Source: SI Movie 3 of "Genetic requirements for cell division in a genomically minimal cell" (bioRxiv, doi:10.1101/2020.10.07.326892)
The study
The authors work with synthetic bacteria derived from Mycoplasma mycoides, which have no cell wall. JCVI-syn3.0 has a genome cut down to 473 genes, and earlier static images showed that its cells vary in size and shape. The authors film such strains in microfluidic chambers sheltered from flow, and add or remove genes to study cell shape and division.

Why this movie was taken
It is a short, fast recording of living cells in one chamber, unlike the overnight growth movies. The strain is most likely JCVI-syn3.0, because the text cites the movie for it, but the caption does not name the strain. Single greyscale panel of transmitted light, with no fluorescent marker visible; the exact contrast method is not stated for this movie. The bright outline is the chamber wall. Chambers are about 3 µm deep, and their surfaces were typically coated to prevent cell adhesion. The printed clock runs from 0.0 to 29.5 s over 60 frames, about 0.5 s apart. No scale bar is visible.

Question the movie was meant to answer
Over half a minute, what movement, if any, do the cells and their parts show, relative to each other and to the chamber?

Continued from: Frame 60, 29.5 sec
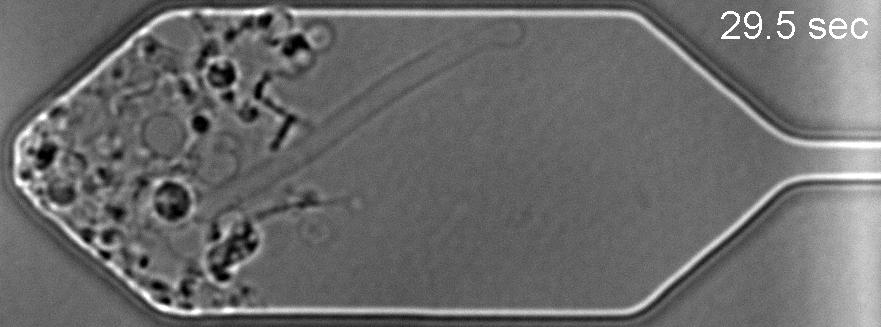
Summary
These wall-less cells, most likely JCVI-syn3.0, are bounded only by soft membrane, so thermal agitation can bend, turn and shift whatever is not held in place. At 0.0 s the population already mixes small dense cells, larger bodies, pale vesicles, a long tube and a thin filament. The large mottled cell, about 2.6 µm across, stays within about a quarter of a micron and a few degrees throughout, so it is held, probably wedged in the 3 µm deep chamber or bound to neighbours. The large tube, about 1.5 µm wide, bends reversibly: nearly straight at 18.0 s, arched at 18.5 s, straighter at 19.0 s. Its outer shaft also swings slowly, about 0.8 µm away from the upper wall by 12.0 s. Its rounded end fades and returns within about 1 µm of the same place, so undulation through focus is likelier than growth or retraction. The branched assembly pivots on its tether, forming a T at 16.5 s and a Y at 21.0 s. The filament, continuous by 12.0 s, swings toward the tube after 24.0 s and dips back only partly by 29.5 s. A dark spot roams inside the round vesicle beneath it without leaving. The granule-filled body flexes, with a brief cleft at 25.0 s, but does not divide. Small free bodies wander in open medium near 15–16, 18.5–19.5, 22–25 and 25.5–29 s.

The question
Cells and their parts jiggle, pivot and bend over fractions of a second to seconds, but the population shows no directed travel along the chamber. Tethered chains move relative to neighbours while staying linked (16.5, 21.0, 29.5 s), and near the upper wall a dense cell and its pale vesicle step together, as physically joined parts should, while neither follows the mottled cell. The tube and filament flex (12.0, 18.5, 25.5 s), spots shift inside vesicles (4.0–6.0, 12.5–17.0, 19.0–21.0 s), and small free bodies take steps of about 1 µm per half-second, as diffusion in water predicts. Such movement also suggests that most cells are not stuck to the coated surfaces. The movie answers clearly that local movement occurs and only partly why: Brownian motion fits best, and syn3.0 is described as non-motile (PMC9710875), but there is no non-living control, the scale is inferred from a matching chamber, and focus changes hide some attachments.

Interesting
First, the large tube keeps its edges parallel while bending, and its contents are pale. It may be a low-tension membrane tube with little cytoplasm. I am fairly confident that it is one tube, unsure of its contents; in the study's syn3.0 growth movie, thin filaments carry the cytoplasmic marker faintly. Membrane dye, a DNA stain and a cytosolic fluorescent protein would test this; its undulation spectrum would estimate stiffness.

Second, the branched assembly's arms stay joined on a bending thread. Incomplete division could leave such links, but adhesion or drawn-out membrane could too. The link is likely, its origin uncertain. Lineage imaging, photobleaching for shared cytoplasm, and comparison with strains given back division genes such as ftsZ would help.

Third, dense cells coexist with pale thin-rimmed vesicles. In the round vesicle below the filament a spot keeps moving for half a minute yet stays inside the rim, which makes enclosure likely there; elsewhere overlap remains possible. The dense cell near the upper wall looks like a cap of cytoplasm on pale vesicles, as in the growth movie of the related strain RGD6, where such vesicles lack the cytoplasmic marker. Another vesicle alternates between a finger-like and a round outline, as a flattened or very soft one might. In walled species grown without their wall (L-forms), internal vesicles can become progeny (PMC5123018); nothing here shows that. Confocal imaging with membrane and DNA dyes, plus osmotic shifts and a viability stain, would separate these possibilities.

